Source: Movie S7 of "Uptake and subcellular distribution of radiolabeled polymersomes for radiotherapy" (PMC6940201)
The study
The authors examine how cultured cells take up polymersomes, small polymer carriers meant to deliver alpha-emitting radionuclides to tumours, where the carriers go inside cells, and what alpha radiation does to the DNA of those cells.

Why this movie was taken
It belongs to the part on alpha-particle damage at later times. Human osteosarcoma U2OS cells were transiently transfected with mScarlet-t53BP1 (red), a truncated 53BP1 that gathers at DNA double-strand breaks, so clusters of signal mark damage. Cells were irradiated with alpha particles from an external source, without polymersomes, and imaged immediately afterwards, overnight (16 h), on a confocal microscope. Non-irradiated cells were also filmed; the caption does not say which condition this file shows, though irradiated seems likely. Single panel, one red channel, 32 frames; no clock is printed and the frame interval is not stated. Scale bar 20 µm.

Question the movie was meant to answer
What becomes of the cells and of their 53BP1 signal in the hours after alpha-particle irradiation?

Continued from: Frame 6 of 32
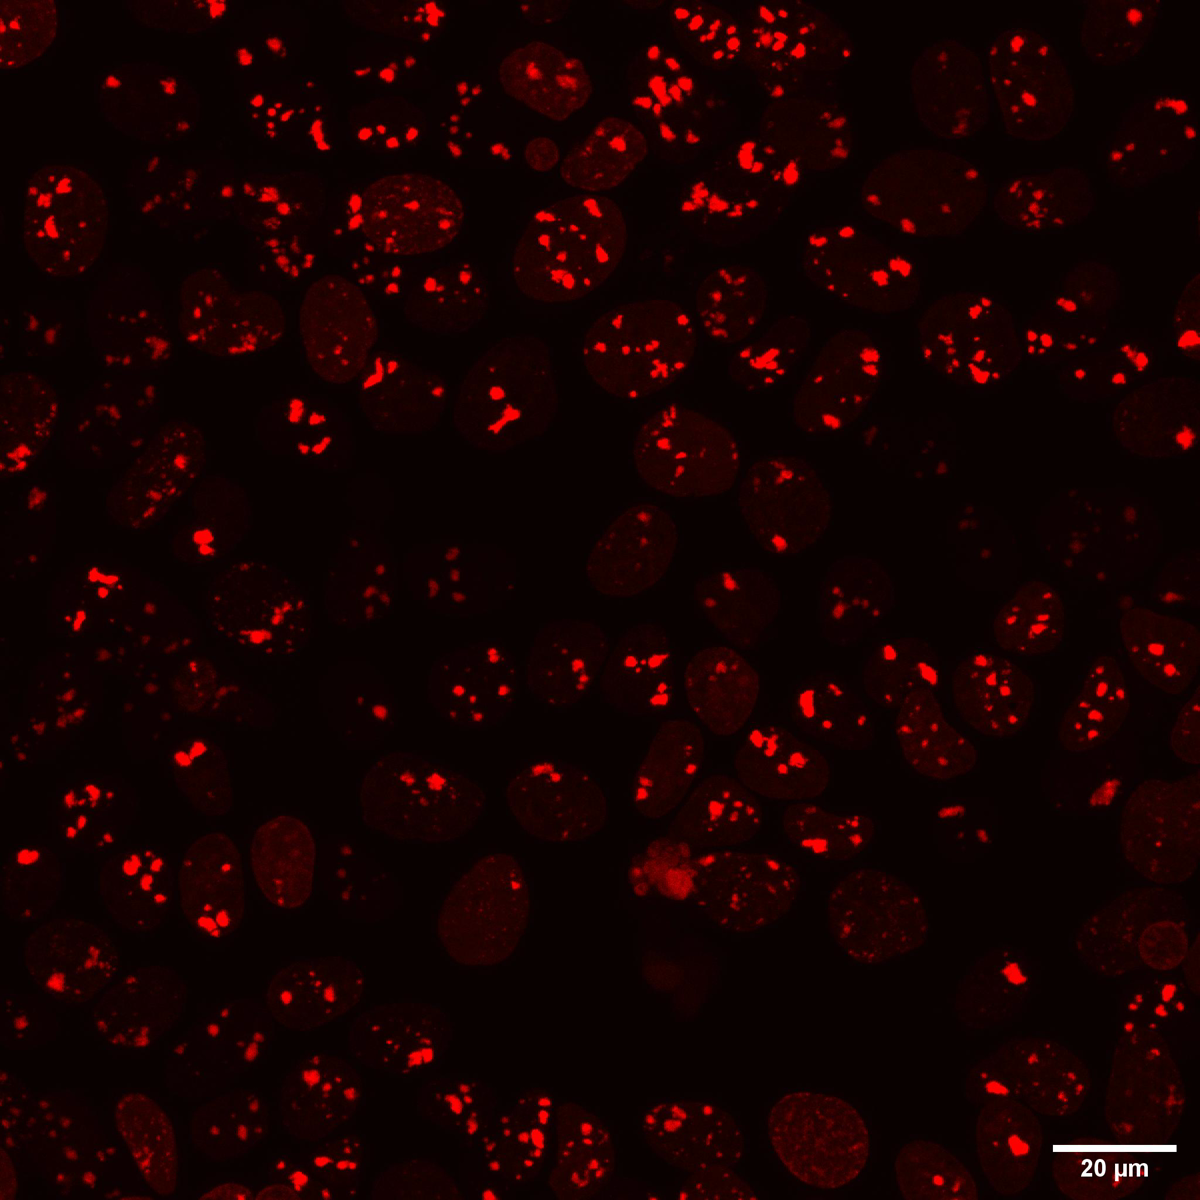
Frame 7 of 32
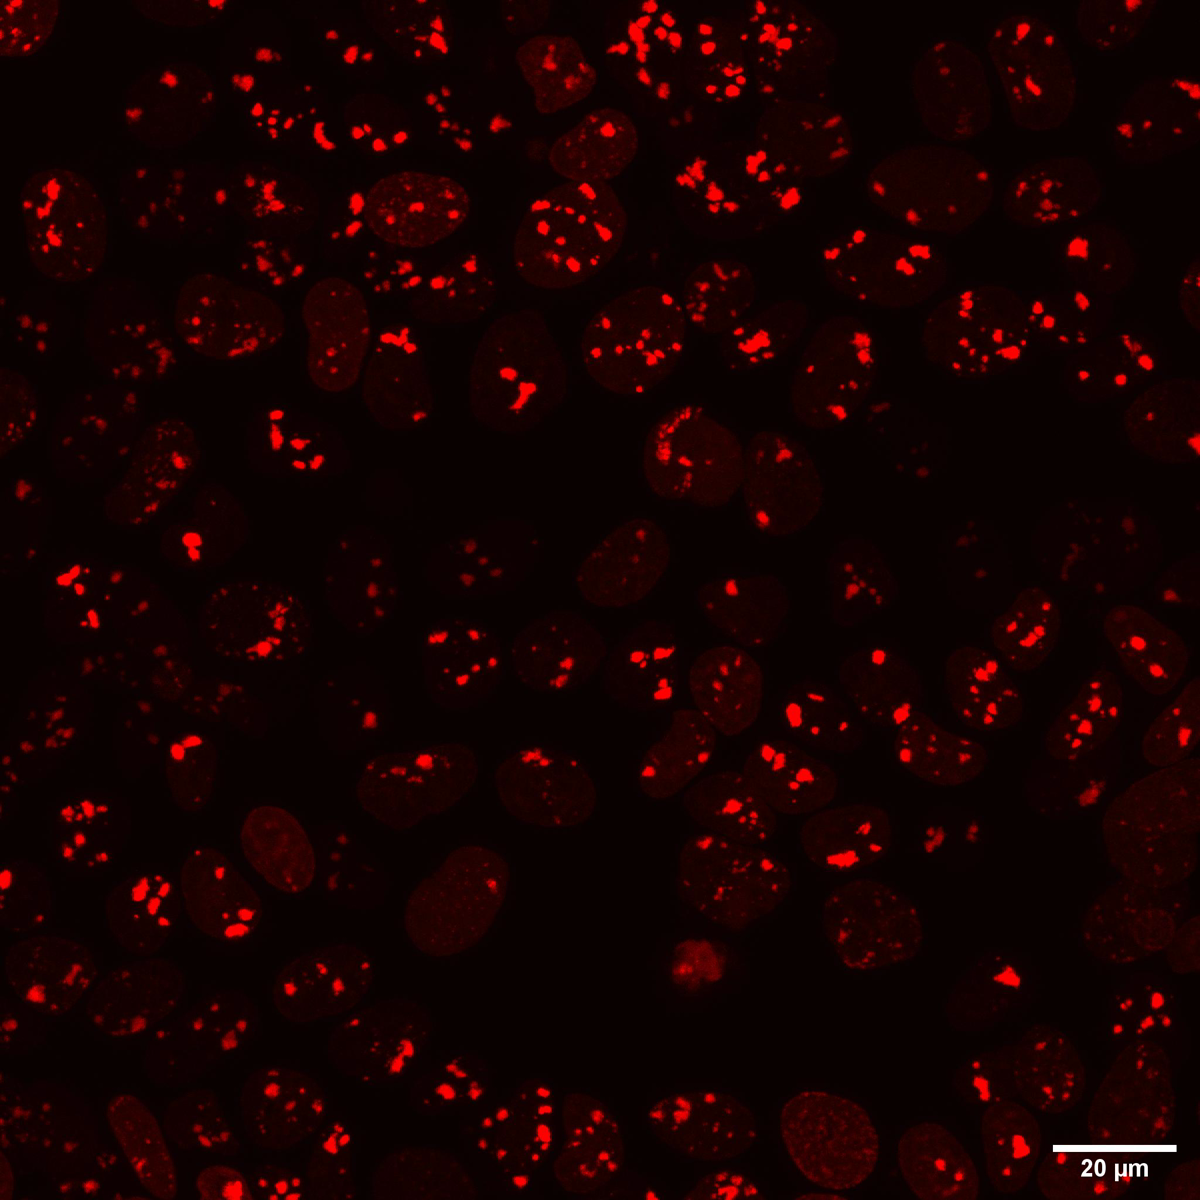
The cells still hold their breaks open, and rotating nuclei carry their t53BP1 domains as sets. In one left of centre, the oval nucleus swings upright, with its large patch now at the top and its lone focus at the opposite end. Its neighbour keeps the same round and forked domains, so this chromatin has neither been cleared nor visibly dispersed.

One nucleus near the centre of the field does look different: its scattered foci along one side now form a curved row of many fine foci near the envelope. Rapid new breakage along such a row seems unlikely. Turning of an existing track into the optical section is more plausible, though broken-up domains or added recruitment remain possible.

The rounded, nearly even nucleus again shows distinct foci, which weakens repair as the reason they faded. The apoptotic-looking mass is now compact about 15 µm away in a gap between nuclei, if it is the same body; a dim one already lay nearby. No mitosis is evident.

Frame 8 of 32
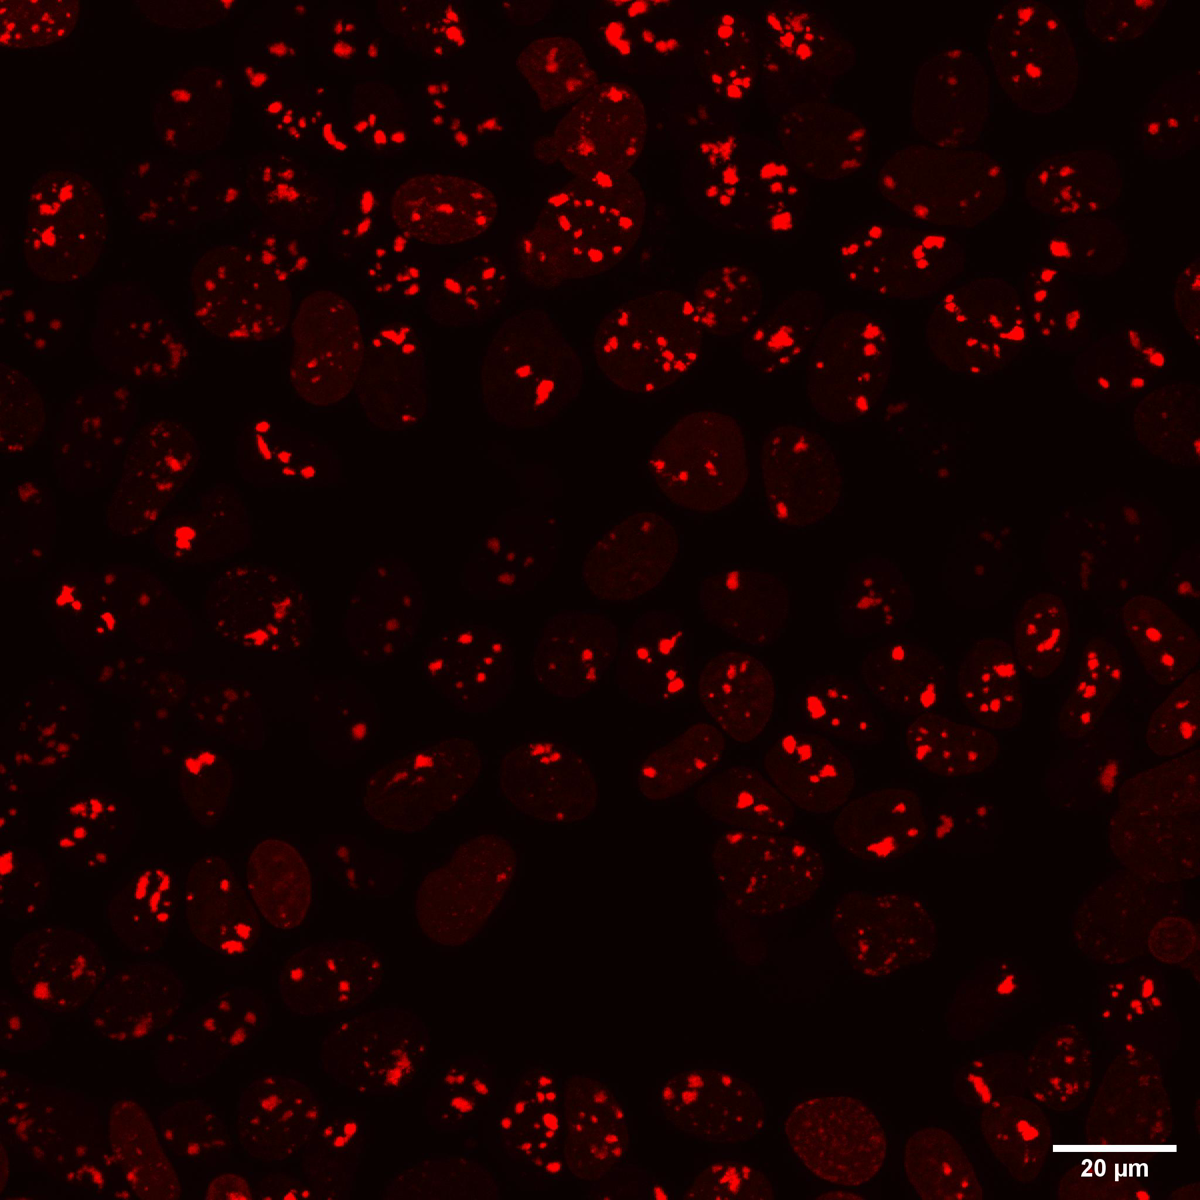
The cells keep most of their large t53BP1 domains, and the fine curved row in the nucleus near the centre now looks like a passing view rather than a new wave of damage. That nucleus shows only a few compact foci near its left side and middle. Repair of the whole row in one interval, while other nuclei keep their marks, is less likely than the nucleus turning or shifting it out of the optical section, although domains merging could contribute.

Other damaged nuclei show the same persistence: one left of centre carries its patches as a curved chain, and another has its set lined up along one side.

The nuclei remain pliable. The nucleus that was bent among crowded neighbours straightens into an oval, while a nearly even one becomes notched. In the upper part, a dim lobe now adjoins a heavily marked nucleus, either a nuclear bulge or an overlapping body. The apoptotic-looking mass has gone from its gap, so it has moved, dispersed or left focus. No mitosis is evident.

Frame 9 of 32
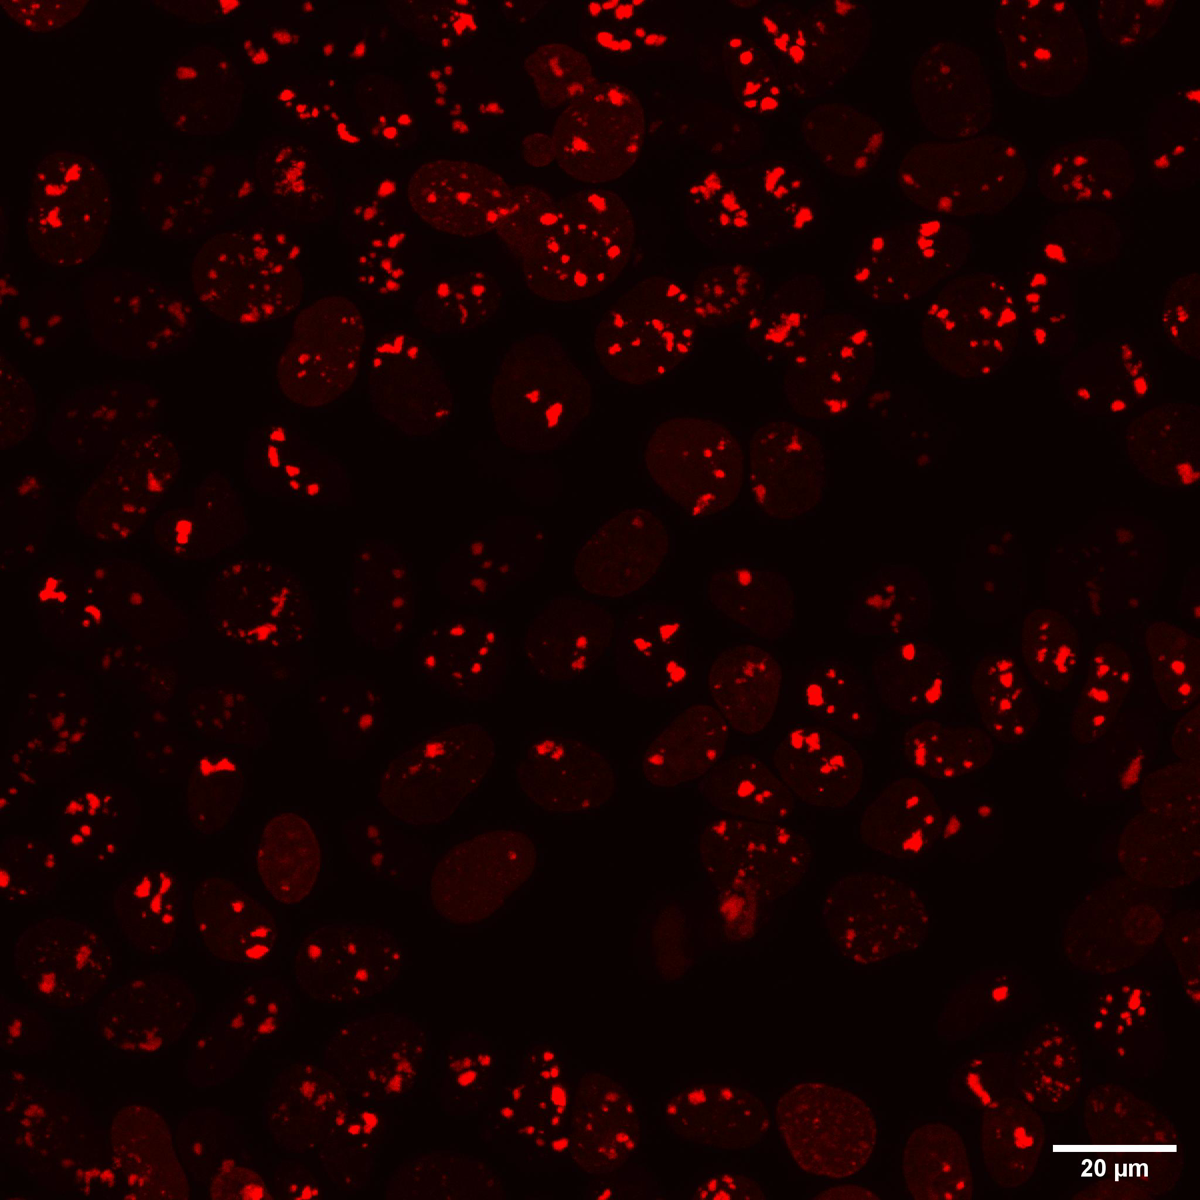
The cells keep their breaks marked, and nuclear rotation again explains the clearest rearrangement. A rounded nucleus near the centre of the field turns about a quarter turn, moving its edge focus from one side to its lower border and showing it as a short streak. The two-patch nucleus above it hardly changes, so this chromatin shows neither clearance nor spreading.

In the upper part, a heavily marked nucleus keeps its foci in nearly the same arrangement, while the dim lobe beside it shifts from its lower to its upper flank. The lobe is therefore more likely an overlapping body than a fixed bulge. Above it, a rounded body about 5 µm across now lies against another nucleus. It has been a separate body since the first frame, free between nuclei with a brighter rim, so this nucleus has moved up to it and did not bud it off; it may be a micronucleus or an apoptotic fragment.

A bright, irregular reporter-positive mass appears below a nucleus with many fine foci. It could be the earlier apoptotic-looking mass returning to view, or another dying cell, but that nucleus stays intact. No mitosis is evident.

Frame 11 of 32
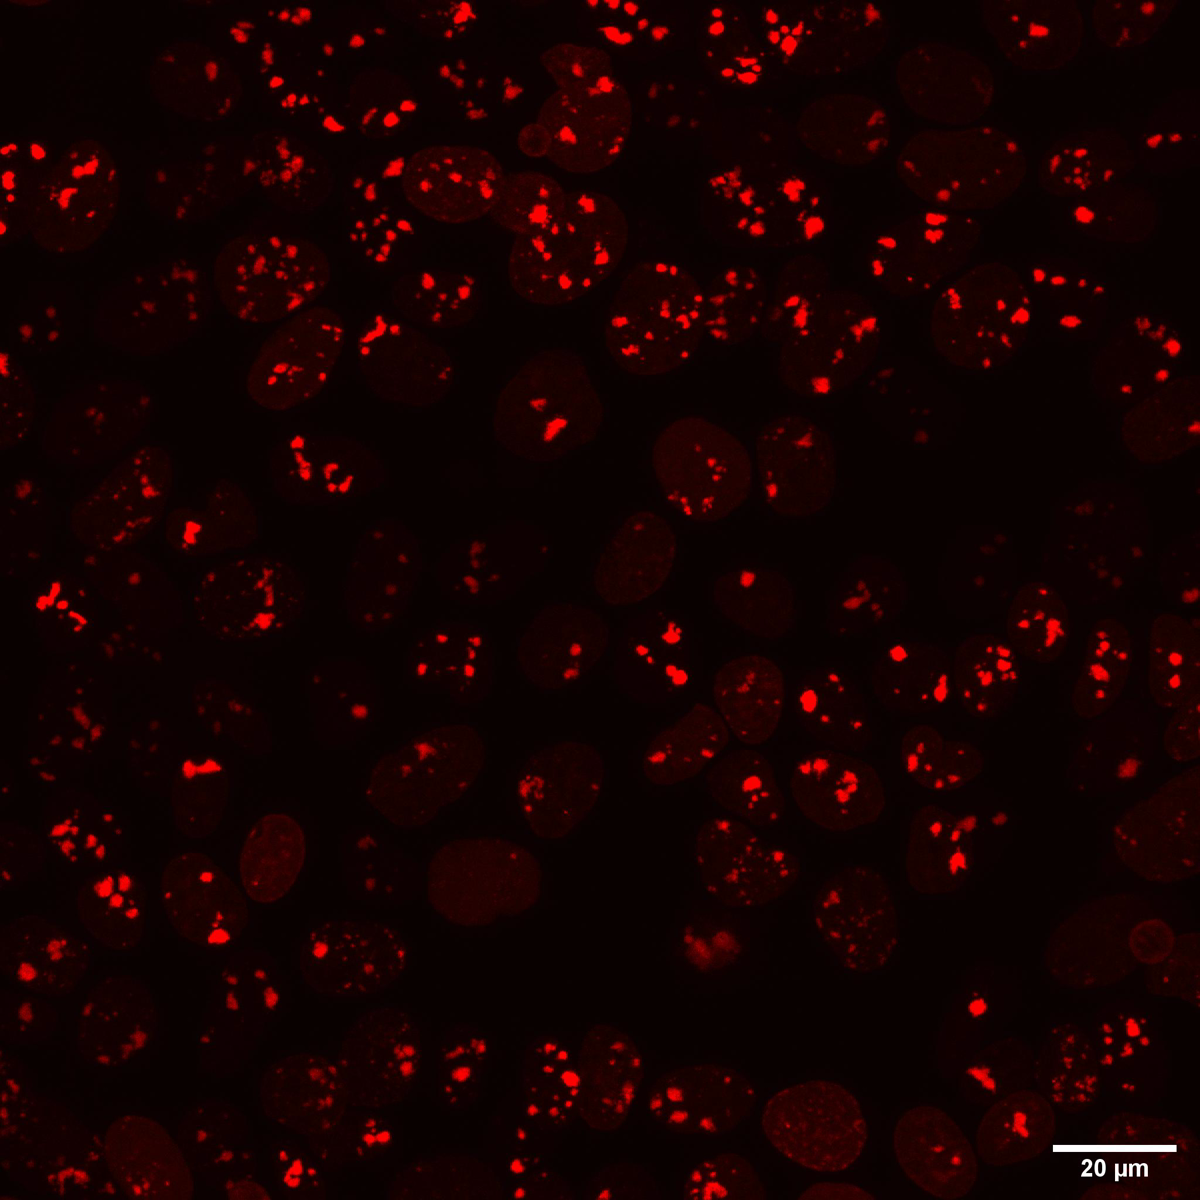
The cells still keep most of their breaks marked, and nuclei turn fast enough to rearrange whole sets of t53BP1 domains within one interval. In the upper right, one nucleus swings its column of large foci into a row, with its main domains still present. The rounded nucleus near the centre of the field carries foci first toward its upper side, then its lower side, while its two-patch neighbour barely changes. Cytoskeletal forces on the nuclear envelope probably drive such turning. Recruitment has stopped rising: the culture's summed focal signal is now about 14% below its peak in the first hours, a small loss that could reflect early repair or bleaching.

The bright mass under the fine-foci nucleus is a separate body: it almost vanishes, then reappears as blurred lumps below that still intact nucleus, consistent with apoptotic remains moving through focus. The 5 µm body stays beside the upper nucleus with a bright rim. Since it was free before the two met, a bleb of this nucleus is unlikely; a micronucleus or apoptotic fragment remains possible. A larger rimmed sphere, about 7 µm, still lies over a dim nucleus at the right, as at the start; its identity is unclear. No mitosis is evident.

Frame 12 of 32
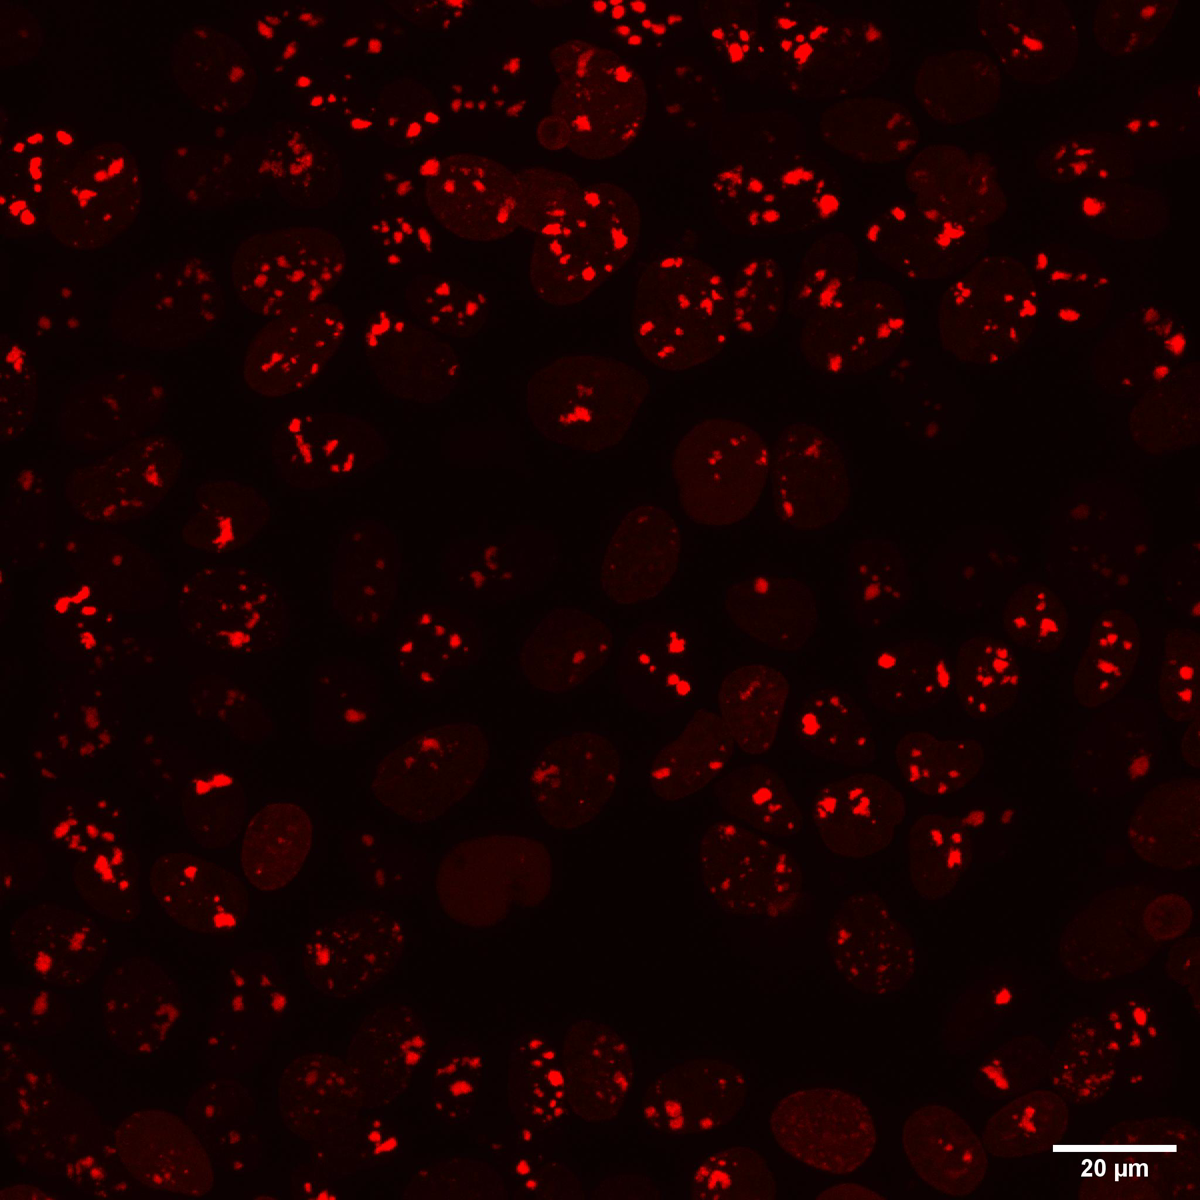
In the upper right, one nucleus abruptly loses its shape and its damage foci. A smooth oval about 21 by 13 µm, with bright foci around its border, breaks into bulging lobes within this interval; its t53BP1 pool brightens as the nucleus compacts, and about two thirds of its focal signal is gone. Crowding alone would not explain that loss. Early apoptosis, or a failed attempt at mitosis that lobulates the nucleus, would fit better, and its heavily marked neighbour keeps its shape and domains. Below the centre of the field, the large, nearly even nucleus gains a deep notch in one side, probably by crowding or cytoskeletal pulling.

The rounded nucleus near the centre again carries its foci on its upper side, leaving the lower half smooth. Turning explains their position, but their summed signal has also fallen by about 40%, so some may be releasing reporter. Its two-patch neighbour now changes too: the nucleus broadens and its larger domain lies flatter, with a ragged outline.

The apoptotic-looking mass below the fine-foci nucleus has vanished, and a faint blur now borders that nucleus, perhaps the same remains out of focus. The rimmed bodies persist; no mitosis is evident.

